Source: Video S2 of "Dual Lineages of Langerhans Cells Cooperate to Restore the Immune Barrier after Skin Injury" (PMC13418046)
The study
The authors make a 1 mm full-thickness punch wound in the dorsal ear skin of mice and use intravital multiphoton imaging under anaesthesia to follow Langerhans cells (LCs, resident immune cells of the epidermis) and epithelial cells during repair.

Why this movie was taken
To compare both cell types when the Rho GTPase Rac1 is deleted in epithelial cells only. Top: control littermate (K14-CreER; Rac1+/-). Bottom: epithelial Rac1 knockout (K14-CreER; Rac1-/-). Tamoxifen was given before wounding. Red: epithelial nuclei (K14-H2B-mCherry). Green: LC cytoplasm (Lang-EGFP). Both panels are x-y views 2 days after wounding, with the wound at left; the dashed line is the initial wound boundary. The ruler gives distance from the wound in mm (0 to 0.6). The printed clock runs from 0 to 6 h; the methods state 4 min intervals, but spacing in this file is not confirmed.

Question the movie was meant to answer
How do epithelial cells and LCs each behave around the wound when epithelial cells lack Rac1, compared with control?

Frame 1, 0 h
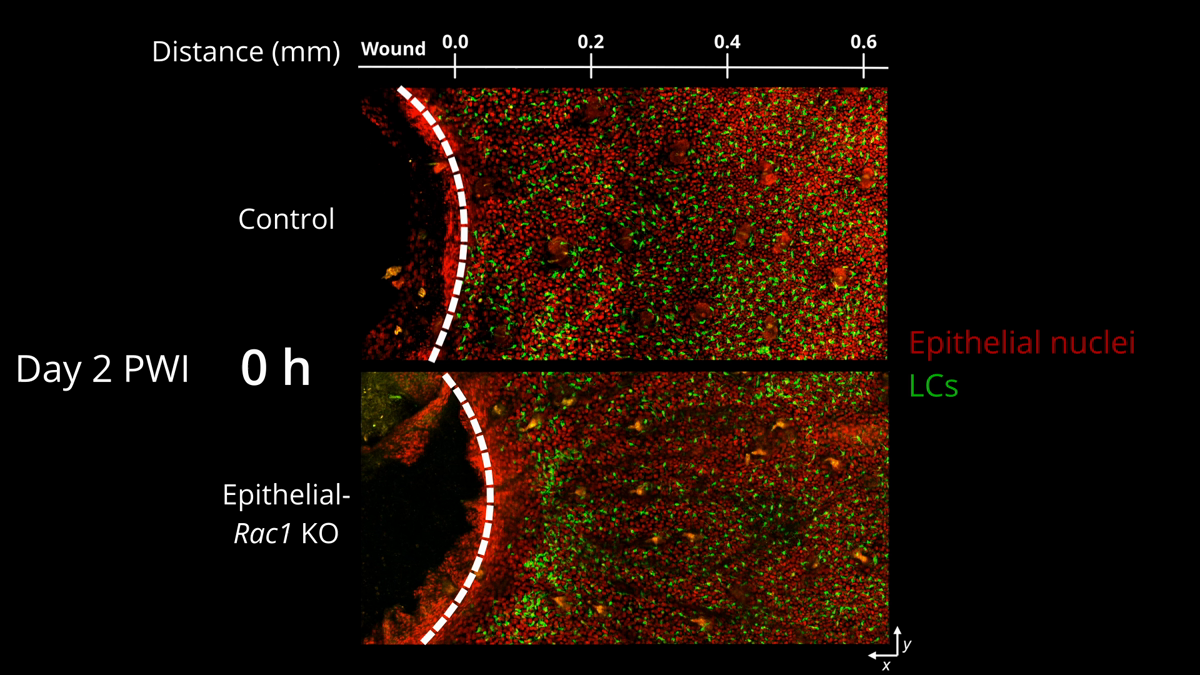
The mouse ear epidermis is a sheet of tightly joined keratinocytes threaded by Langerhans cells, resident immune cells that normally sit spaced apart with dendrites reaching between their neighbours. After a full-thickness punch, keratinocytes near the edge normally move as a connected sheet to cover the gap while cells further back divide. Rac1 drives the branched-actin protrusions that help such cells crawl and also influences their adhesions. Because Rac1 is deleted only in epithelial cells, the Langerhans cells keep theirs, so any change in their behaviour should originate in their epithelial surroundings.

At day 2, both epidermises still form a continuous H2B-mCherry nuclear carpet interrupted by hair follicles. In the control, EGFP-labelled Langerhans cells are scattered through the sheet, thinning toward the margin but with some close to it, and only a narrow bright rim lines the original edge. In the knockout, the margin carries a broader, dense, hazy epithelial band, perhaps piled-up or thickened cells, though scab autofluorescence may contribute. Langerhans cells are scarce there but crowd together just behind it, about 0.1–0.15 mm along the ruler, suggesting that they have accumulated behind a stalled front. One still image cannot show movement, so whether either population is advancing remains open.

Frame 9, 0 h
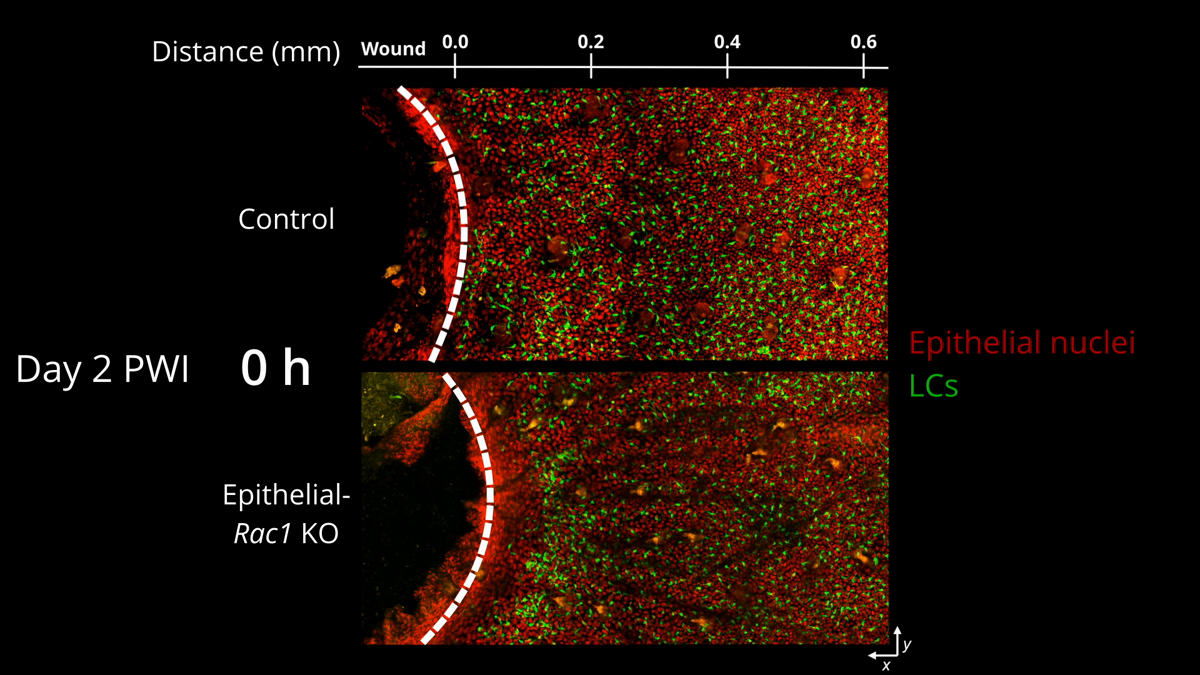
Keratinocytes in both epidermises are already creeping toward the wound, but so slowly that less than an hour barely shifts them. In the control, nuclei 0.05–0.1 mm behind the original edge move in by about 1 µm relative to the tissue farther back, and the Langerhans cells among them move the same way almost as far. In the knockout, nuclei at that distance cover about a third as much, and those nearest the margin hardly move. The knockout Langerhans cells stay crowded about 0.1–0.15 mm along the ruler without a shared drift, so this arrangement is not a momentary fluctuation and was probably built up over the preceding two days.

The control's tongue of keratinocytes beyond the edge also creeps forward across its middle, by roughly 4 µm, as more of its nuclei become visible. The hair follicles, anchored in the dermis, hold their places and serve as landmarks. A genotype difference this small needs hours to become convincing; around scratch wounds in mouse back skin, basal keratinocytes move at a median of about 3 µm per hour (PMC7723264).

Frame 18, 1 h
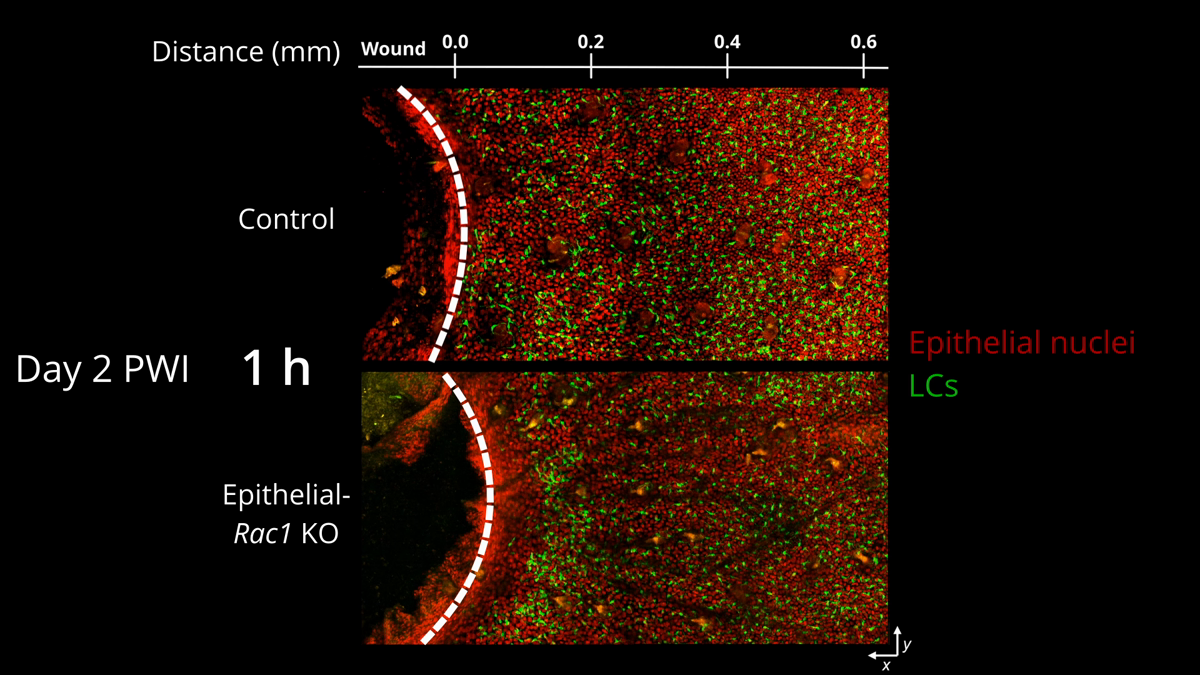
The control sheet and its Langerhans cells keep moving toward the wound together, both by about 1 µm this hour just behind the edge. The Rac1-deficient keratinocytes 0.05–0.1 mm back advance about half as far, and those at the margin almost not at all. Individual Langerhans cells in the knockout crowd change outline and shift among their neighbours, but the group neither enters the dense marginal band nor disperses. Because these cells retain Rac1, a likely explanation is that the altered epithelium ahead is hard to enter or fails to carry them forward; loss of a guidance cue is also possible.

The wound side of the boundary shows the contrast best. Control H2B-mCherry nuclei lie separately beyond the original edge, a keratinocyte tongue that is still filling in: its leading edge gains another 2–3 µm across the middle and more nuclei appear within it, though tissue rising into the imaged depth could add to this. The knockout has only ragged, compact tissue past the line, bordering a largely nucleus-free gap that does not narrow. That suggests poorer resurfacing without Rac1, although a single x-y view could miss epithelium crawling deeper beneath the scab.

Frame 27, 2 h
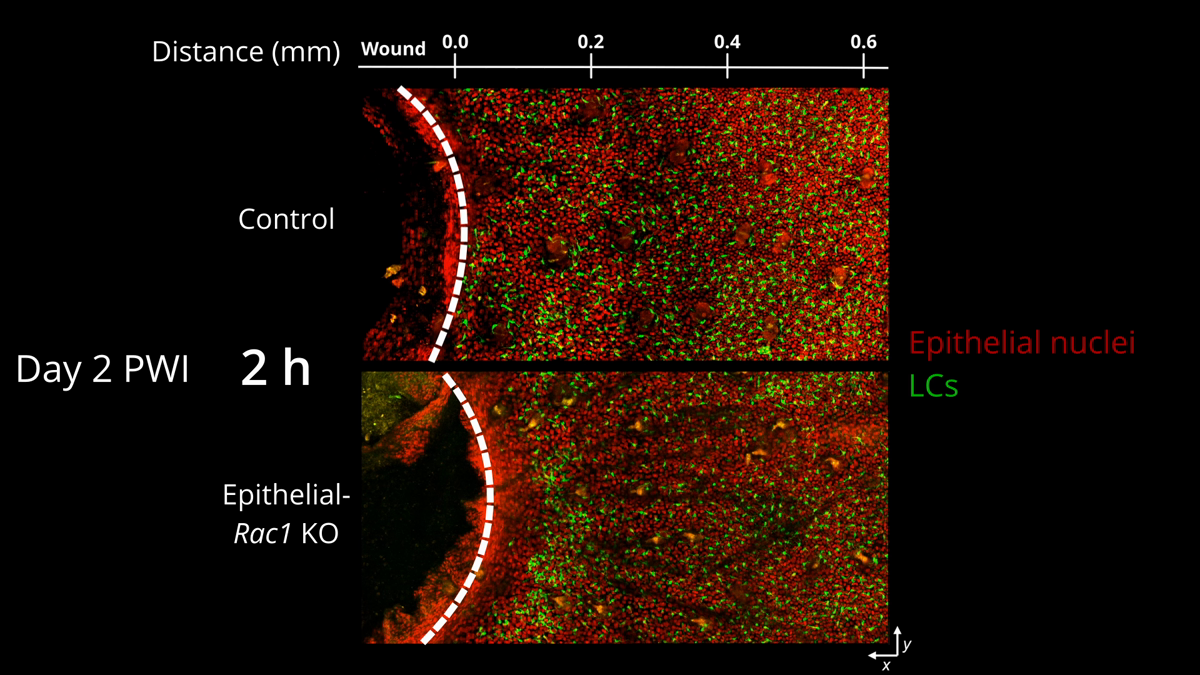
The control keratinocytes move fastest close to the wound, about 1 µm this hour within 0.1 mm of the edge and almost nothing beyond 0.4 mm, so the sheet is being slightly stretched toward the gap. The Rac1-deficient sheet shows the opposite near its margin: cells 0.1–0.25 mm back creep in by about half a micrometre while the ragged margin moves less, so tissue slowly converges on a nearly stationary edge. The knockout Langerhans cells remain crowded where that convergence occurs, with local shifts but no net travel into the dense band. Their brightness changes are no larger than the flicker between time points, so they do not indicate cell loss.

The control's Langerhans cells become denser and more evenly distributed beyond about 0.4 mm and are more loosely spaced nearer the wound, many of them elongated, apart from a local concentration around 0.1–0.2 mm. The knockout therefore differs in the extent of its crowding rather than in having any. Stretching of an advancing sheet could spread control cells out, whereas cells carried toward a barely moving front would accumulate. Local loss or retraction of dendrites could also contribute, and this hour's displacement is far too small to have built the pattern.

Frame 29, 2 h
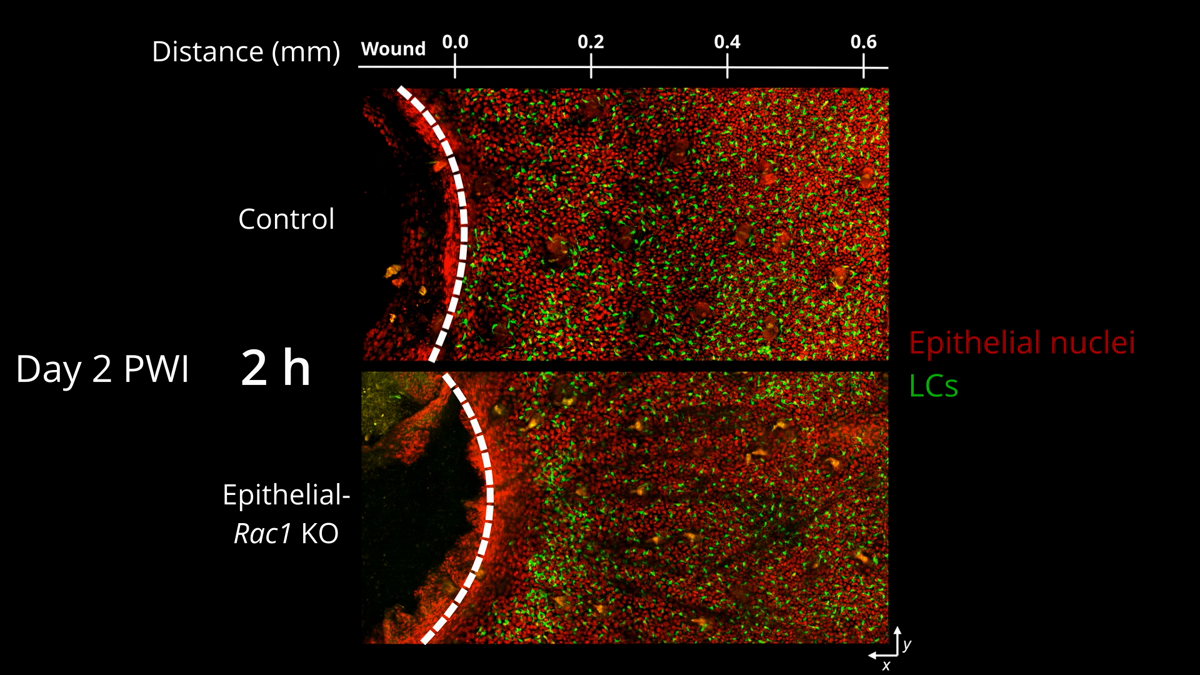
Neither population visibly relocates within this interval, too short for the printed clock to advance. Control Langerhans cells keep their places among the same keratinocytes and hair follicles, and the knockout crowd stays behind the dense margin. Both reporters brighten together across the whole control, so this is a change in acquisition rather than in the cells. The stillness says little about stalling, since even a migrating sheet would shift by less than a cell width in minutes.

The Rac1-deficient epidermis does show a lasting feature not yet discussed: dark, roughly radial streaks, poor in nuclear signal, run back from the wound between the follicles, and the control lacks comparable ones. They are probably shallow folds that carry nuclei out of the imaged plane, perhaps because the skin is under uneven tension around a poorly covered wound. Mounting could also wrinkle the ear, so they are not evidence of active pulling by keratinocytes. Such folds could also hide some Langerhans cells locally, but the crowd extends across areas between them.

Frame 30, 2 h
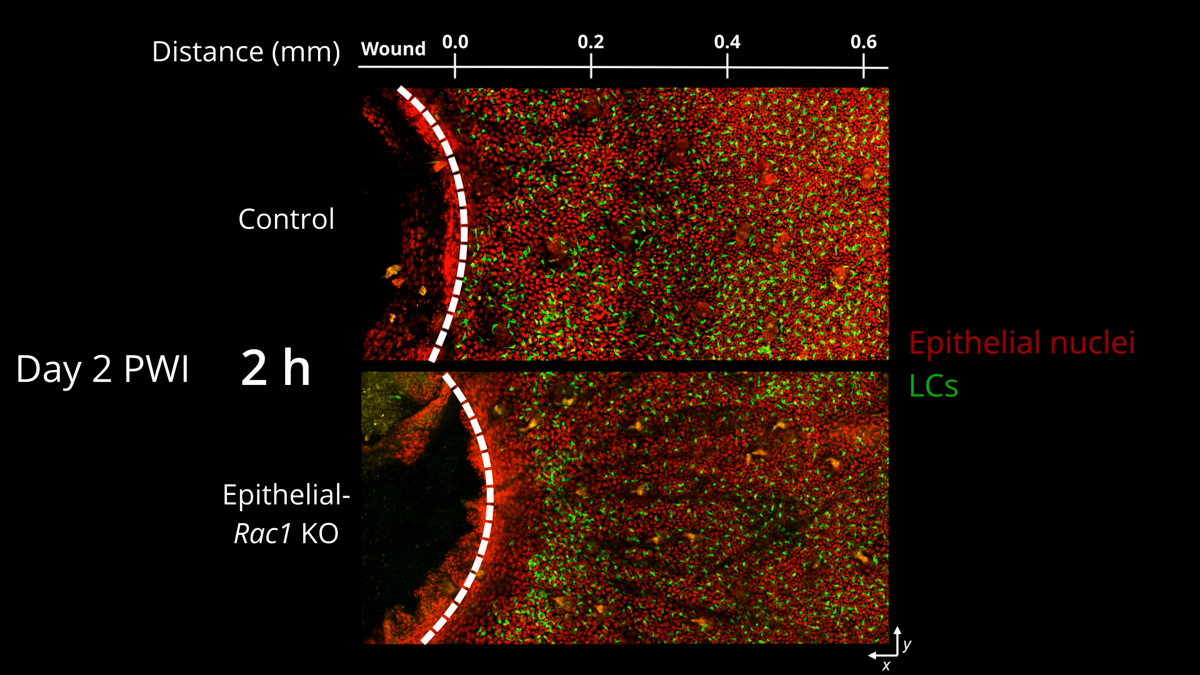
Neither epidermis shows visible net movement over this interval, again within the same printed hour; a few minutes is too short for a sheet moving at about 1 µm per hour. The control's Langerhans cells and keratinocyte nuclei hold position relative to the hair follicles, with only slight changes in outline, and the knockout crowd remains in place.

The control keratinocytes do show a gradient that bears on Langerhans cell spacing. Within roughly 0.3 mm of the wound, their H2B-mCherry nuclei look larger and more widely separated, whereas farther back they are smaller and tightly packed, and Langerhans cells are generally denser there too. Cells enlarging and spreading as the sheet was drawn forward could space out both populations, which would fit the earlier stretching idea. The Rac1-deficient epidermis has a similar nuclear gradient behind its margin, however, so this spacing cannot by itself explain why its Langerhans cells crowd. It may be a general response of keratinocytes near a wound, and an optical section passing through different epidermal layers could also produce it.

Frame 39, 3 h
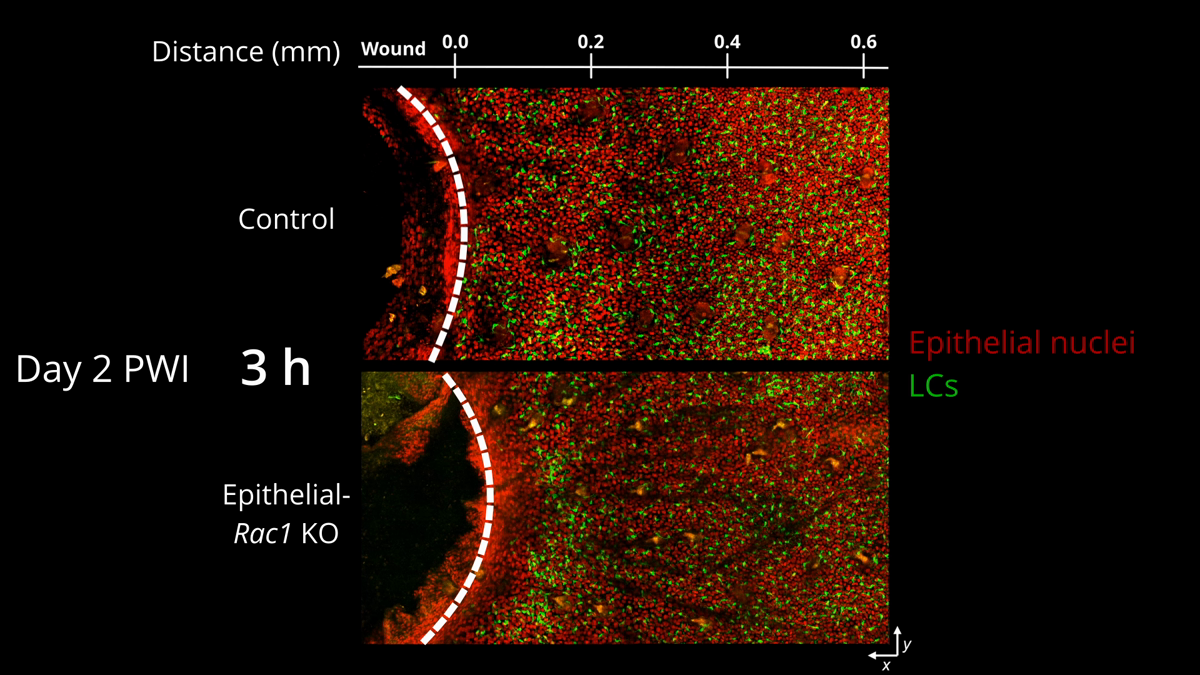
The control sheet goes on advancing for another hour, its keratinocytes just behind the original edge moving in by about 0.8 µm and its Langerhans cells by a little less. The middle of its tongue gains no further length, but its nuclei become more numerous and distinct, lying lengthwise along the front, as they have been doing since the start. Keratinocytes are probably filling in behind the leading cells, although tissue rising into the imaged depth could look the same. The Rac1-deficient keratinocytes 0.05–0.25 mm back also creep forward, by about half a micrometre, but the margin in front of them stays almost fixed and the gap is not filled.

Over the three hours so far, the control sheet near the wound has covered about 4 µm and the knockout about 2 µm, so Rac1 loss has slowed the flow rather than abolished it. The difference in Langerhans cell spacing must still mostly reflect movement before imaging began, because these distances are small beside the width of the crowd.

Several control Langerhans cells lie around the rim of a follicle about 0.25 mm back. They may simply be fitting around that anchored obstacle. In other work, follicles can recruit Langerhans cell precursors, but no cells are seen emerging here.

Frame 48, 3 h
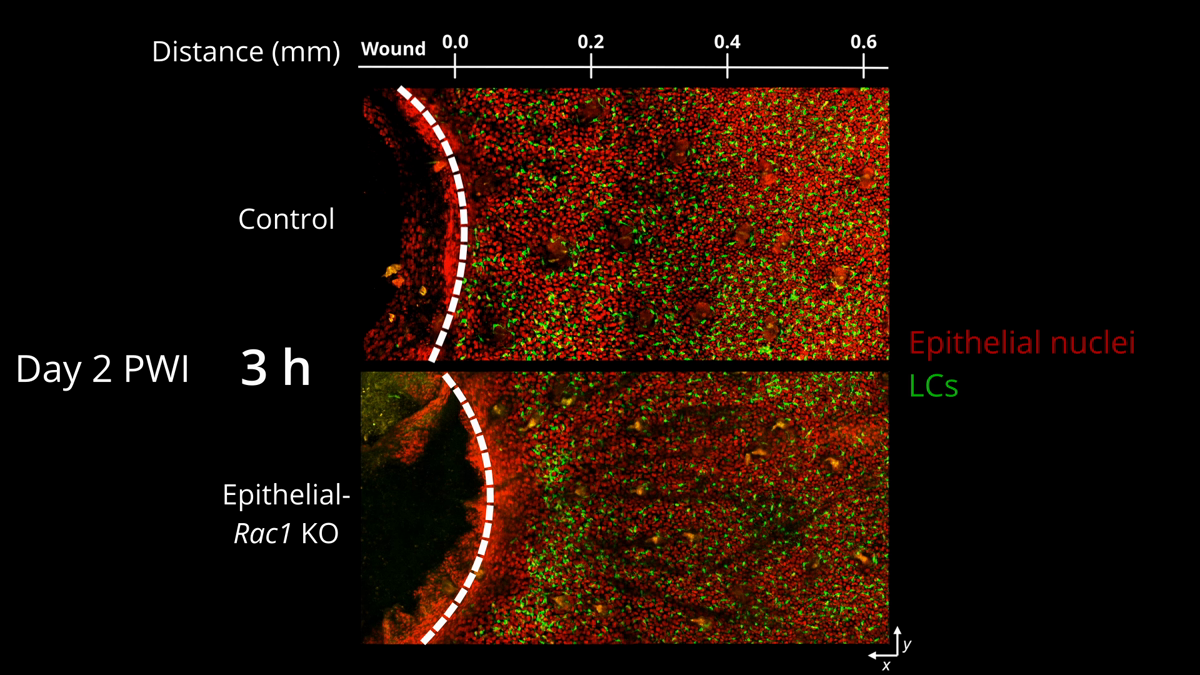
Both sheets keep creeping toward the wound within this part of the third hour, the control by about 0.9 µm just behind its edge and the Rac1-deficient one by almost as much at that distance. The knockout margin itself still barely moves, so the cells behind it are closing up rather than resurfacing the gap. Control Langerhans cells drift in with the keratinocytes around them. In the knockout, individual Langerhans cells within the crowd cross between neighbours in various directions, with only a slight average drift toward the wound, and the crowd stays behind the dense margin.

The knockout does refine the earlier fold idea. In a nucleus-poor patch around 0.45–0.5 mm, where H2B-mCherry is dim, several Langerhans cells remain clearly visible throughout. The tissue there has therefore not simply dropped out of view, and my suggestion that such areas hide Langerhans cells is weakened, at least for this patch. Langerhans cell bodies normally sit just above the basal layer, so the imaged plane probably passes above most basal nuclei here. Local keratinocyte thinning or weaker reporter expression could look the same, and a single x-y view cannot tell them apart.

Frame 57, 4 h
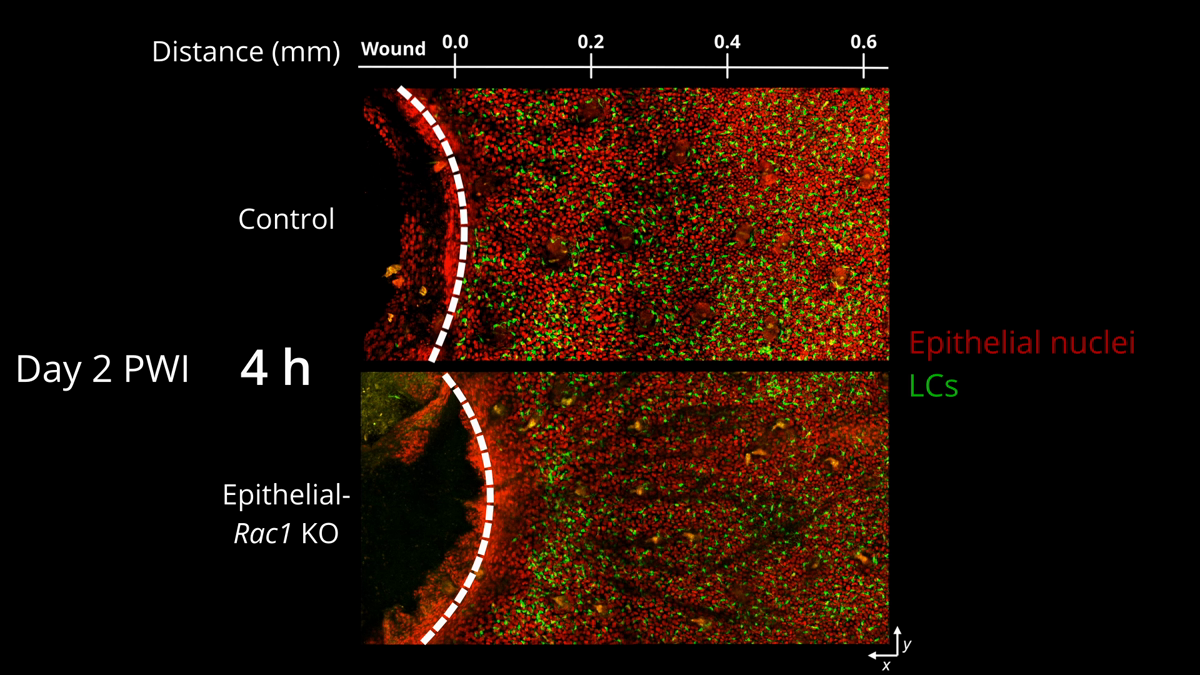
The control keratinocytes still flow toward the wound at about 1 µm per hour near the edge, and the tongue ahead of them, now filled with closely grouped nuclei, moves only slightly. Sparse nuclei along one stretch of its edge fade briefly, which probably reflects depth. The Rac1-deficient sheet flows more slowly this hour, its ragged rim and nucleus-free gap persist, and its Langerhans cells still lie behind the dense band.

A control Langerhans cell far from the wound, about 0.55 mm back near a follicle, is the most mobile cell here: a bright, irregular EGFP-positive body shifts by roughly 10–15 µm through stationary keratinocytes and presses against a neighbouring Langerhans cell. Langerhans cells can therefore move through this epidermis on their own, as well as drifting with it. It could be one activated cell or two in contact.

Almost no Langerhans cells are visible in the control tongue. Their absence from the knockout's margin is therefore not, by itself, a Rac1 effect. Nor is an empty tongue a rule, because another wild-type day-2 wound from this study has many Langerhans cells beyond the original edge; here they may arrive later or lie at another depth.

